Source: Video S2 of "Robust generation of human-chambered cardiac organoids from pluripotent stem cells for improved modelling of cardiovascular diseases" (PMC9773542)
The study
The authors differentiate human embryonic stem cells (H7 line) towards heart cells, aggregate them in Matrigel on day 7 to make organoids with a central cavity, and test the organoids as a model of cardiac hypertrophy. From day 28, organoids are left untreated or given endothelin-1 (EDN1), a vasoconstrictor, at 50 or 100 ng/ml for three weeks.

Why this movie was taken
It is the representative 50 ng/ml EDN1 organoid at week 3, one of a set of three (untreated, 50 and 100 ng/ml). Single-panel brightfield video from a Nikon Ti-S microscope with an sCMOS camera; no fluorescent marker. In brightfield the paper describes the chamber as a lighter core in the middle of the organoid. For analysis, images were extracted every 0.1 s, about 300 per video, and the outer boundary and inner chamber were outlined separately. The frame interval of this file is not stated, and there is no printed clock or scale bar.

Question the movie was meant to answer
How do the outer boundary and inner chamber of a treated organoid behave over time, and with what rhythm and extent, if any, do they move?

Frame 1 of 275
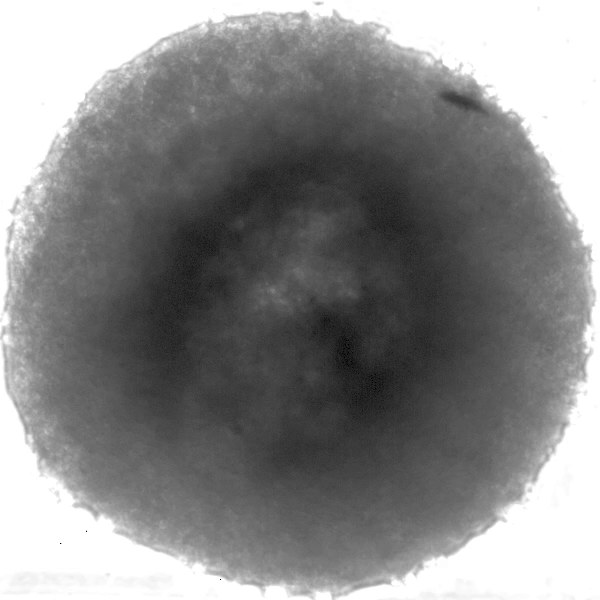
The organoid is a ball of human stem-cell-derived heart tissue built around a cavity, and three weeks of EDN1 have probably pushed its cardiomyocytes toward hypertrophy. In other cardiomyocytes, EDN1 acts through Gq-coupled receptors, raising IP3-driven calcium release and protein kinase C activity, which promotes cell growth and sarcomere assembly. Such tissue normally beats unpaced: some cells depolarise spontaneously, gap junctions spread the action potential, and calcium released from the sarcoplasmic reticulum lets myosin pull on actin. If the wall contracts in concert, it should draw in the outer boundary and squeeze the chamber; a stiff, poorly coupled or weakly contractile wall would move less, or only locally.

Here the tissue forms a nearly round, continuous mass with a thin, translucent edge. Its darkest band, where light crosses the most or densest tissue, surrounds a paler core that fits the chamber. The core is uneven and its border diffuse, and a dark strand intrudes into it, perhaps a wall fold, an ingrowth or cell debris. The cavity may therefore be partly filled or overlain by tissue. One frame cannot show whether the wall is contracted, relaxed or quiescent, nor prove hypertrophy, since cell size is not resolved.

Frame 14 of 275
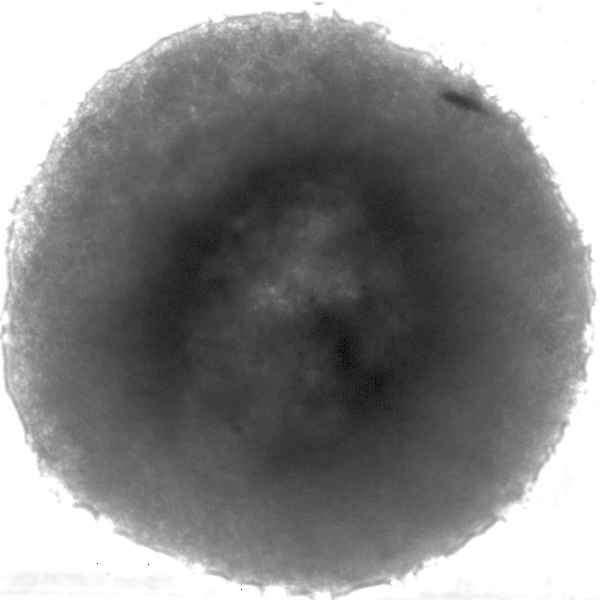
The organoid has just beaten once. Its wall starts to pull in around frame 9, reaches its smallest outline at frame 11 and has recoiled most of the way by now, although the tissue beyond the base of the intruding strand still keeps about a sixth of its displacement. At the peak the organoid's projected area is about 0.6% smaller than at rest, so this is a small but whole-tissue contraction; debris lying outside it in the dish stays put, which rules out a jolt of the stage.

An inward pull over two or three frames followed by a slower recoil is what cardiomyocytes would produce if a shared action potential released calcium, myosin pulled on actin, and calcium was then pumped back into the sarcoplasmic reticulum. Brightfield shows only the mechanical result. If the frames are about 0.1 s apart, as in the paper's analysis, the pull-in takes 0.2-0.3 s. One beat gives no rhythm yet, and it does not show whether EDN1 has altered the force.

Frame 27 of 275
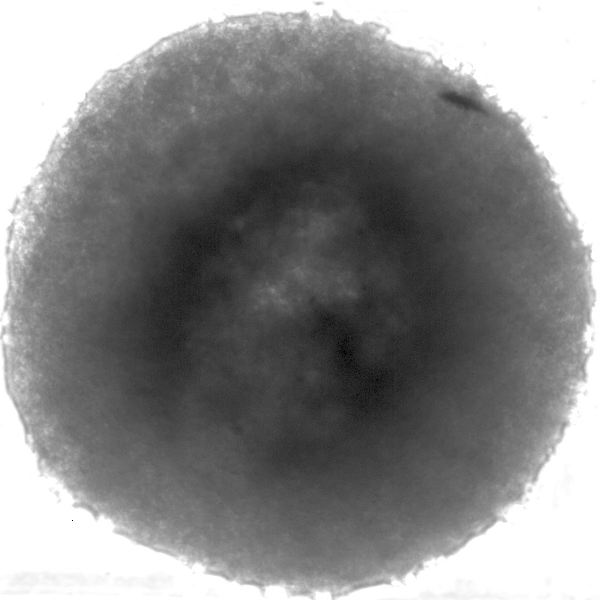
The organoid wall is resting between beats. After the contraction just before this interval the outer boundary, the dense band, the pale core and the intruding strand settle back to where they were, and no second pull-in follows. The last of the recoil is slow: the rim creeps outward by a few percent of its stroke before it is fully back.

A fast recoil followed by a slow tail fits two processes, first the detachment of myosin as calcium is removed, then the viscous and elastic return of matrix and passive tissue. That split is a guess, since the movie reports neither calcium nor stiffness. At the paper's 0.1 s spacing, if it applies, the pause since the contraction peaked has now lasted about 1.6 s. During such a pause pacemaker cells should be depolarising slowly toward threshold, but no electrical signal is imaged.

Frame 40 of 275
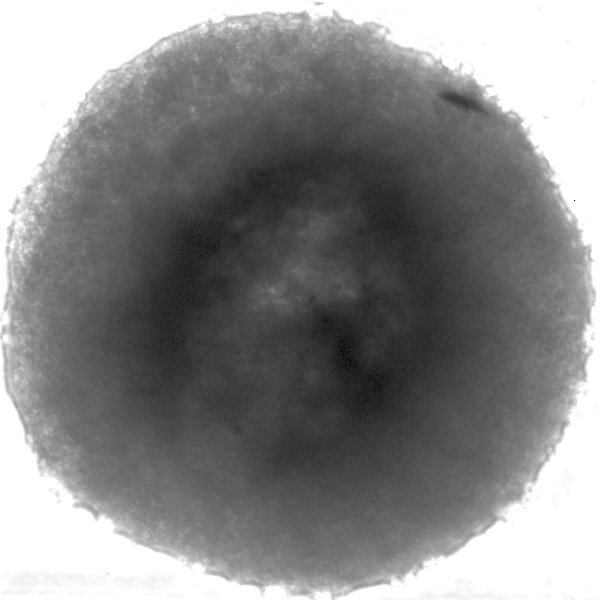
The organoid beats again, so it has a rhythm of its own. The wall pulls in from frame 35, peaks at frame 36 and has mostly recoiled by now, 25 frames after the previous peak. At the paper's 0.1 s spacing, if it applies, that is one beat every 2.5 s, about 24 per minute. The outline again shrinks by about 0.6%, the same as in the first beat.

A repeated beat of equal size, with no electrode described, points to cells in the tissue that fire by themselves and recruit the same muscle each time through gap junctions. In human embryonic stem-cell-derived cardiomyocytes the hyperpolarisation-activated funny current is reported as a main contributor to such spontaneous firing (PMC3477113). The chamber region joins in: the bright core patches and the strand shift together with the wall and return. The movie cannot say which cells act as the pacemaker, or whether EDN1 has changed the interval.

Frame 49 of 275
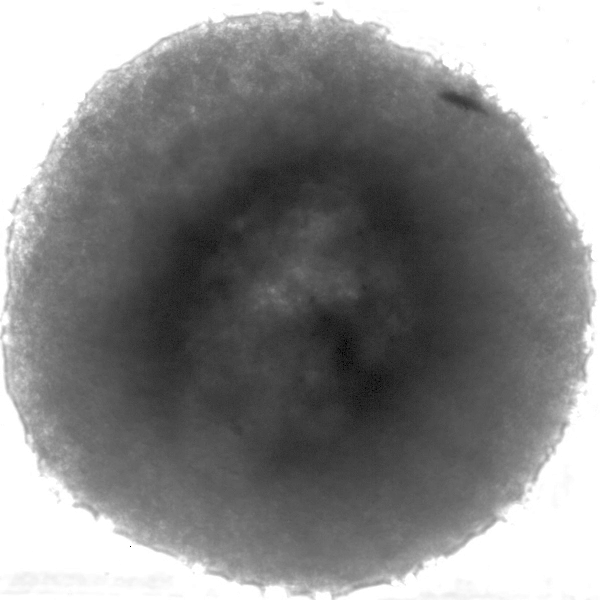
The organoid is at rest again after its second beat. The outer wall, chamber border, core patches and intruding strand sit in their resting positions, and the rim is down to the last few percent of its recoil. No small twitch appears within the pause, so there is no sign of a second site firing out of turn or of muscle that contracts separately from the main beat.

Returning to the same resting shape means the contraction is fully reversible at this scale: the elastic wall and any fluid in the cavity restore the dimensions once the muscle relaxes. A wall held in partial contraction by raised diastolic calcium would also look still, so the resting tension itself is not known from these frames.

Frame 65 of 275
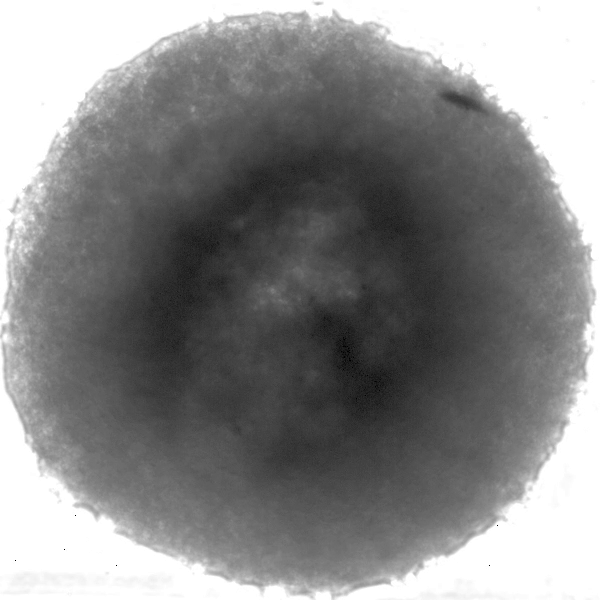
The organoid is caught relaxing from its third beat. The wall pulled in from frame 61 and peaked at frame 63, and the scalloped rim beyond the strand's base is still about 40% displaced. This beat came about 26 frames after the last, close to the first interval, so the rhythm so far is steady.

The contraction is not a uniform squeeze. The scalloped flank travels farthest, by about 1% of the organoid's radius, partly inward and partly sideways along the rim, whereas the flank across the core from the dark body near the rim bulges slightly outward. Muscle keeps nearly constant volume, so strong shortening in one part of the wall can push tissue and cavity contents toward a weaker part. Unequal muscle content, fibre direction or attachment could each produce this pattern; brightfield does not separate them, and EDN1 need not be involved.

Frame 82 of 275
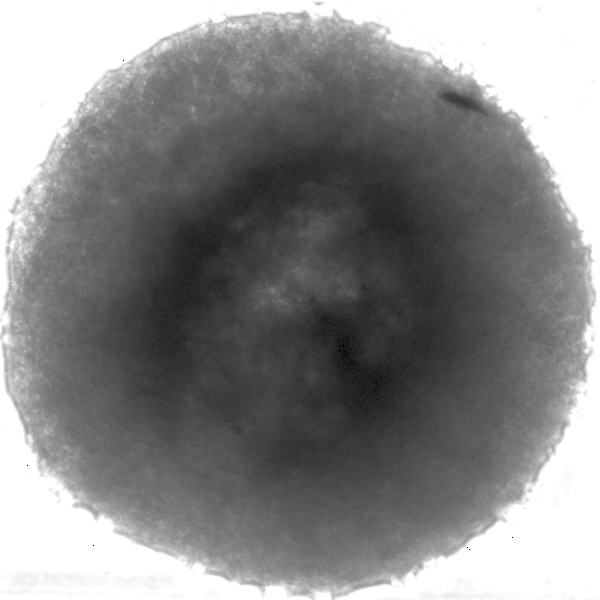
The organoid rests through this interval after completing the recoil from its third beat. Rim projections, chamber border, core patches and strand are back in register, and the part of the rim that bulged outward has also returned. That flank relaxes more slowly than the rest, which suits tissue being pushed and stretched by its neighbours and then returning passively, although slower calcium removal in its own cells would look the same.

The resting outline is the same as before the beat to within a few hundredths of a percent of its area, so the wall is neither shrinking nor dilating from beat to beat. At this rhythm the muscle is relaxed most of the time, which in a working heart would leave long filling periods; whether this chamber fills or empties with anything is not shown.

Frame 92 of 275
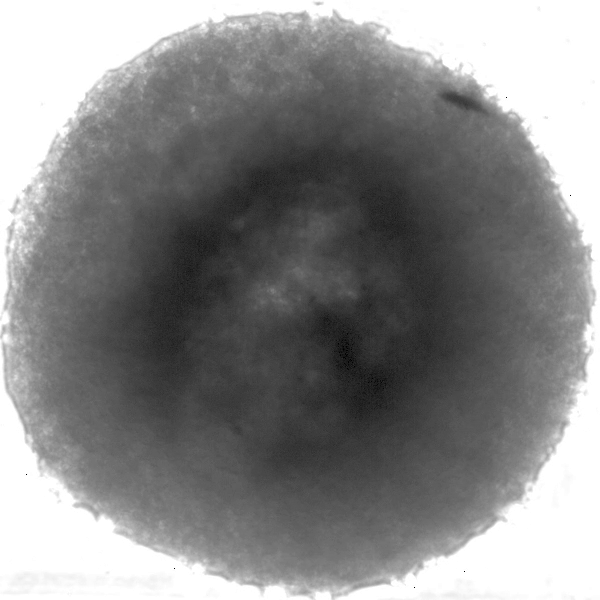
The organoid beats a fourth time, about 26 frames after the last, and is now in late recoil, with roughly a fifth of the displacement left on the scalloped flank. The contraction peaked at frame 89 and again reduced the outline by about 0.6%.

The chamber region moves too, but by less than the strongest rim: the bright core patches shift by about 0.35% of the organoid's radius, in the same direction as the pull from the scalloped flank. Most of that is the core being carried along by the stronger side of the wall. A true squeeze of the cavity would bring the core features closer together; on average over the beats so far they do so by only a few tenths of a percent of area, near the limit of what these blurred features allow. The wall on the scalloped flank also narrows slightly while the flank that bulges thickens, so the two sides do not share the load equally.

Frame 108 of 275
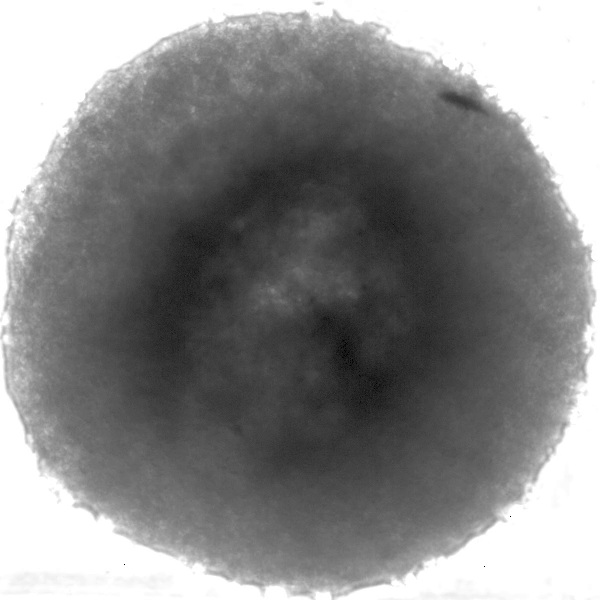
The organoid returns to rest and stays there. The flank's thin outer edge, the speckled tissue beneath it, the dense band and the chamber border go back to their resting spacing after the fourth beat, and nothing contracts between beats. The tissue layers therefore slide and return together, without a lasting shift between them, as expected of cells joined by adhesions and matrix.

At the paper's 0.1 s spacing, if it applies, the three intervals so far are 2.5-2.6 s, about 23 beats per minute. In stem-cell-derived pacemaker cardiomyocytes the funny current activates more slowly, and at more negative voltages, after day 30, as beating slows (PMC8245366). A tissue about seven weeks old could be slow for that reason, which is a guess here and would apply with or without EDN1.

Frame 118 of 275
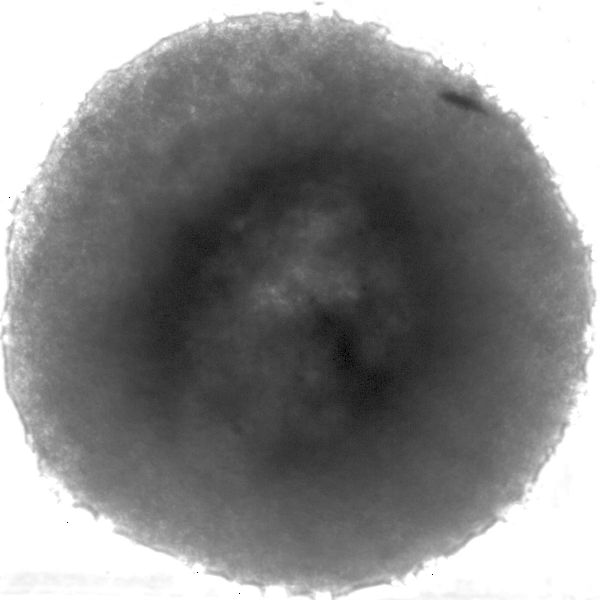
The organoid's next beat is late. By now 29 frames have passed since the wall last peaked, whereas the earlier intervals were 25-26 frames, and the rim, chamber region and strand are all still at rest. No weak or local twitch marks the moment when the beat was due, so the muscle was apparently not activated, rather than activated in only one part of the wall.

A pacemaker that takes longer to reach threshold would do this, for example if its diastolic depolarisation or its spontaneous calcium release slowed for one cycle. A pacemaker that fired on time but failed to capture the surrounding muscle is another possibility, which voltage or calcium imaging could test. The dark elongated body near the rim moved with its surrounding tissue in the earlier beats, so it is attached to the organoid or embedded in it.

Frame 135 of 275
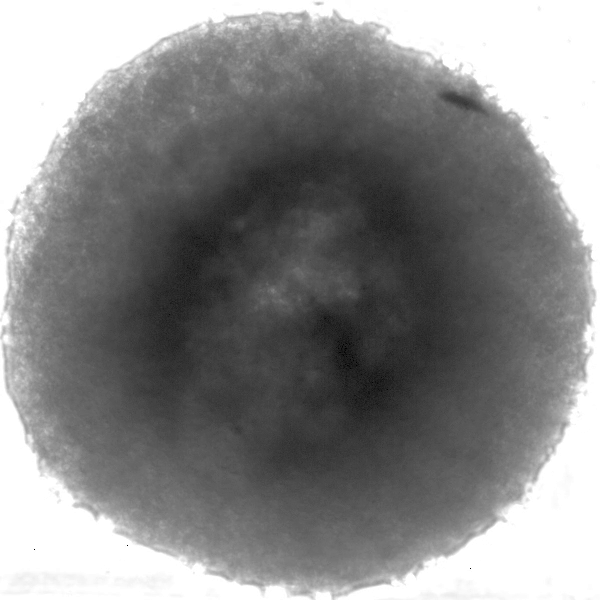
The late beat arrives: the organoid's wall contracts from about frame 119, peaks at frame 121 and has settled back to rest by now. The interval was about 32 frames, a quarter longer than the earlier ones. That is much shorter than the doubled interval expected if a steady pacemaker had simply dropped one beat, so the pacemaker probably ran slow for one cycle, was reset, or was replaced by a slower site.

The contraction after this pause is no larger at the rim than those before it. In working heart muscle a longer pause can strengthen the next beat, because the sarcoplasmic reticulum has more time to reload with calcium. The lack of such a gain fits stores that were already refilled by the usual interval, or stores that contribute little, but a pause lengthened by only a quarter is a weak test.

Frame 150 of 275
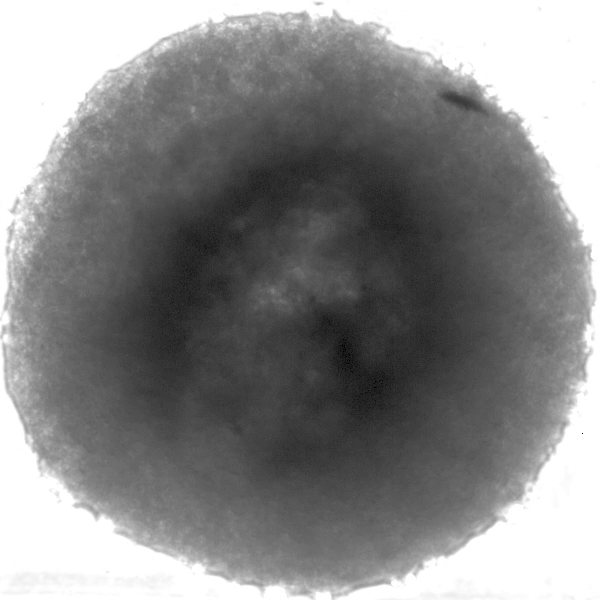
The organoid has returned to its usual interval. It contracted at about frame 147, some 25-26 frames after the last beat, and is now finishing its recoil, with about a sixth of the displacement left on the scalloped flank and more where the rim bulges outward.

The intruding strand moves with each beat by about half a percent of the organoid's radius, its inner end and its base travelling the same distance along its length. It is therefore carried by the surrounding tissue without measurable shortening, so it behaves like an attached fold or ingrowth rather than loose debris floating in the cavity. Whether it contains muscle is not known: a contracting strand held at both ends could also keep its length.

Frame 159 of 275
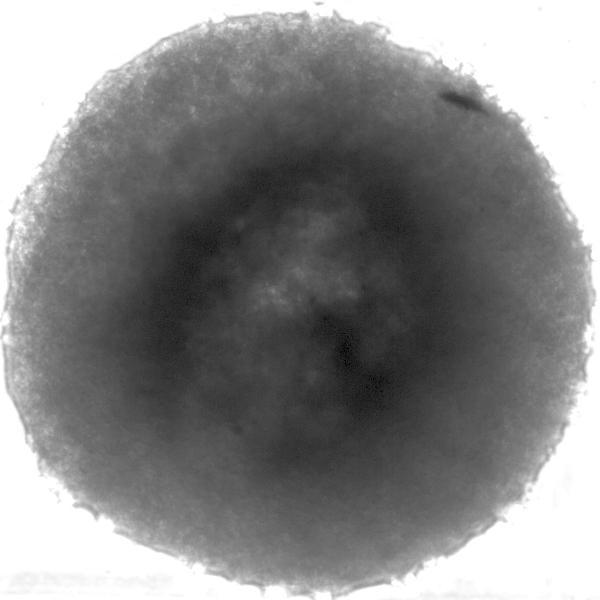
The organoid rests after its sixth beat. The strand, the bright points beside its inner end and the rest of the core lie where they lay before the contraction, and the outer rim is still. The strand therefore returned with the wall, without being left bent or displaced.

The pause again contains no extra twitch. After an action potential, cardiomyocytes are briefly refractory and the sarcoplasmic reticulum must recover before it can release again, which protects coupled tissue from being re-excited by the same wave. The clean pauses here are consistent with one dominant pacemaker driving the tissue, although quiet subordinate pacemakers could be present and simply be reset by each beat.

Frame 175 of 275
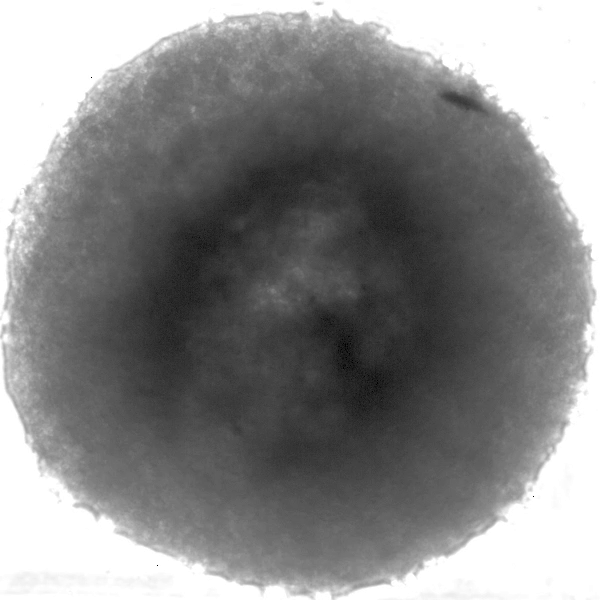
The organoid beats again at frame 172 and is now about three quarters relaxed on the scalloped flank. The interval is again 25-26 frames, so the one long pause did not start a slowing trend.

The movement is not quite simultaneous around the wall. The rim near the dark elongated body begins to move first, and the flank on the far side of the core, next to the part that bulges outward, last, about one frame later; at the paper's 0.1 s spacing that would be roughly 0.1 s. Excitation starting on one side and conducted through gap junctions would give such an order. A mechanical cause is also possible, because a flank that is pulled by its neighbours moves when their tension reaches it, so the order alone does not locate the pacemaker. The specks outside the edge last for single frames and are not shed cells.

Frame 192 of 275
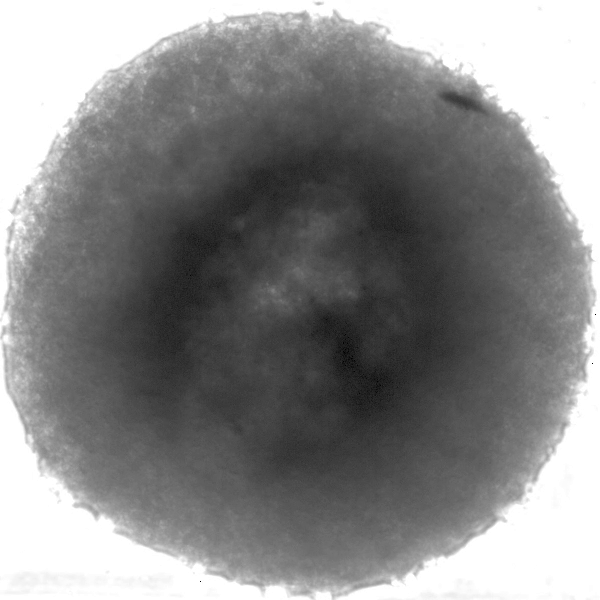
The organoid completes its recoil and rests. On the flank opposite the intruding strand, the thin outer layer lies smooth over the speckled tissue, as it did before the beat. This side moves least in each contraction, less than a third as far as the scalloped flank, so the muscle here either shortens less or shortens mainly along the rim or along the viewing axis, where little of it would show.

Such unevenness is expected when cardiomyocytes in an organoid are not aligned around the chamber as they are in a heart wall, or when non-muscle cells are distributed unevenly. The frames cannot tell these apart, and without aligned layers a beat can move the tissue visibly while changing the cavity little.

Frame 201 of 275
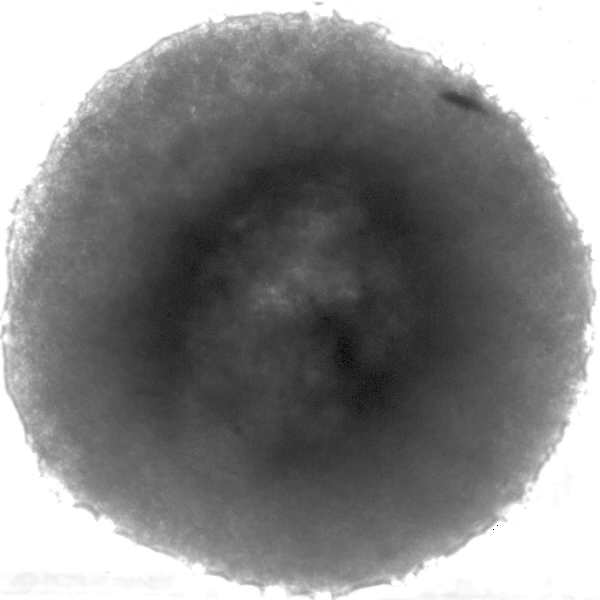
The organoid has beaten once more, with its peak at frame 198, about 26 frames after the last, and the scalloped flank still keeps about a fifth of its displacement. The timing now varies by less than half a frame from one beat to the next, apart from the single long pause earlier.

The size is as regular as the timing: peak movement on this flank stays within a few percent from beat to beat. Cardiomyocytes in a coupled tissue fire all together or not at all, so equal strokes mean the same muscle is recruited each time and its calcium supply recovers fully between beats. There is no alternation of strong and weak beats, which would suggest calcium cycling failing to keep up. That regularity describes this organoid only and does not show what EDN1 did to it.

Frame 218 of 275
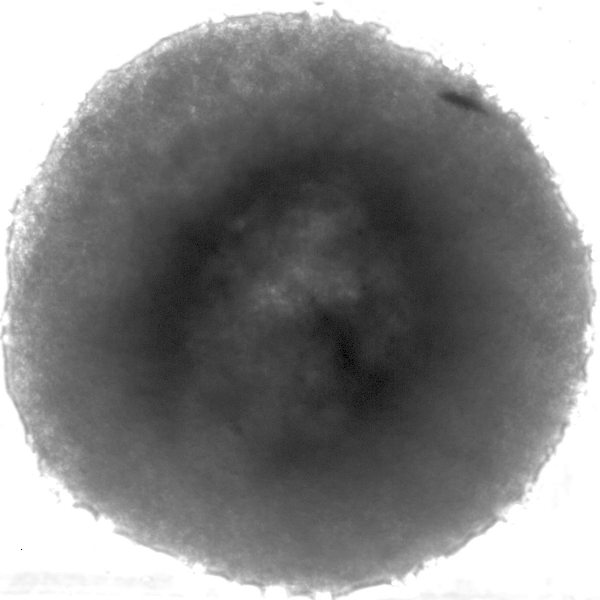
The organoid is at rest between beats. On the flank across the core from the dark body near the rim, the curved flap at the outer edge and the small dark spot by the chamber border have returned to their resting distance. This is the flank that is pushed outward during contraction, and its resting shape is restored each time, so the bulge is an elastic response rather than a progressive stretch.

A region that lengthens while the rest of the wall shortens wastes part of the work of each beat, as a passive or late-activated segment does in a heart. Here it could be tissue with little muscle, with muscle that starts slightly later, or simply the freest side of an organoid held elsewhere. Stains for muscle, or calcium imaging of this flank, would be needed to choose.

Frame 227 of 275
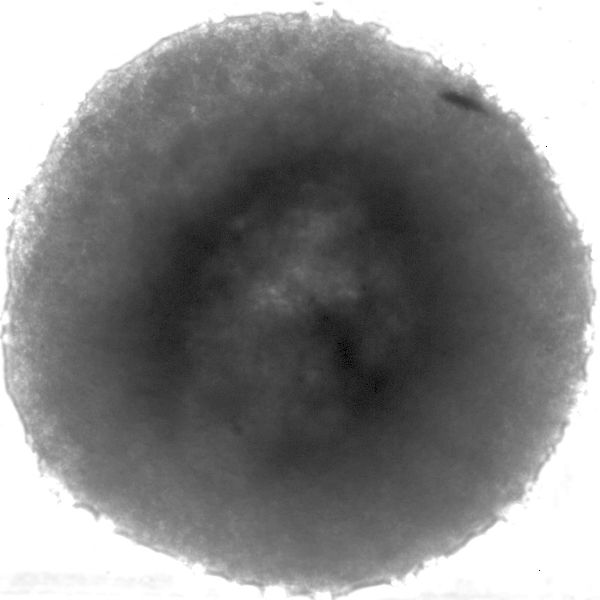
The organoid beats for the ninth time, with its peak at frame 224, and is now late in its recoil, the scalloped edge keeping about a fifth of its displacement. The interval is again about 26 frames; at the paper's 0.1 s spacing, if it applies, the pacemaker has fired every 2.5-2.6 s except for one pause of about 3.2 s.

Contraction and relaxation are both brief compared with that cycle: the wall is more than half displaced for about three frames. Human stem-cell-derived heart tissue that beats slowly like this still has working calcium release and removal, since each beat starts and ends sharply. Slow rate and small stroke are therefore separate matters here, one set by the pacemaker cells and the other by how much of the wall shortens and how stiff it is. Neither can be assigned to EDN1 from this organoid alone.

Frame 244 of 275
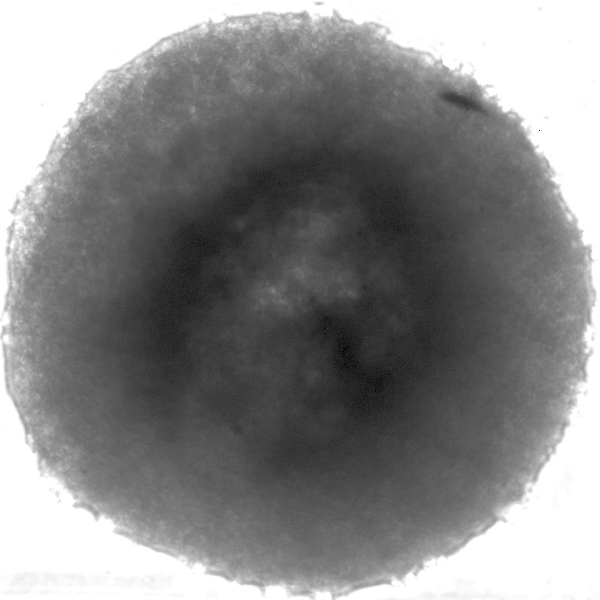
The organoid rests after its ninth beat, with the thin outer layer, the speckled tissue beneath it and the chamber border on the flank opposite the strand all back in place. The rim still creeps outward very slightly through the pause, by less than a tenth of a percent of the radius, so relaxation is almost but not quite complete when the fast recoil ends.

In a heart, a slow late phase of relaxation can come from lingering calcium, slow crossbridge detachment or stiff matrix, and all three are discussed in hypertrophy. Since most of the recoil here is fast, the tail is a small part of the beat, and it cannot be read as an EDN1 effect without the same measurement on untreated organoids.

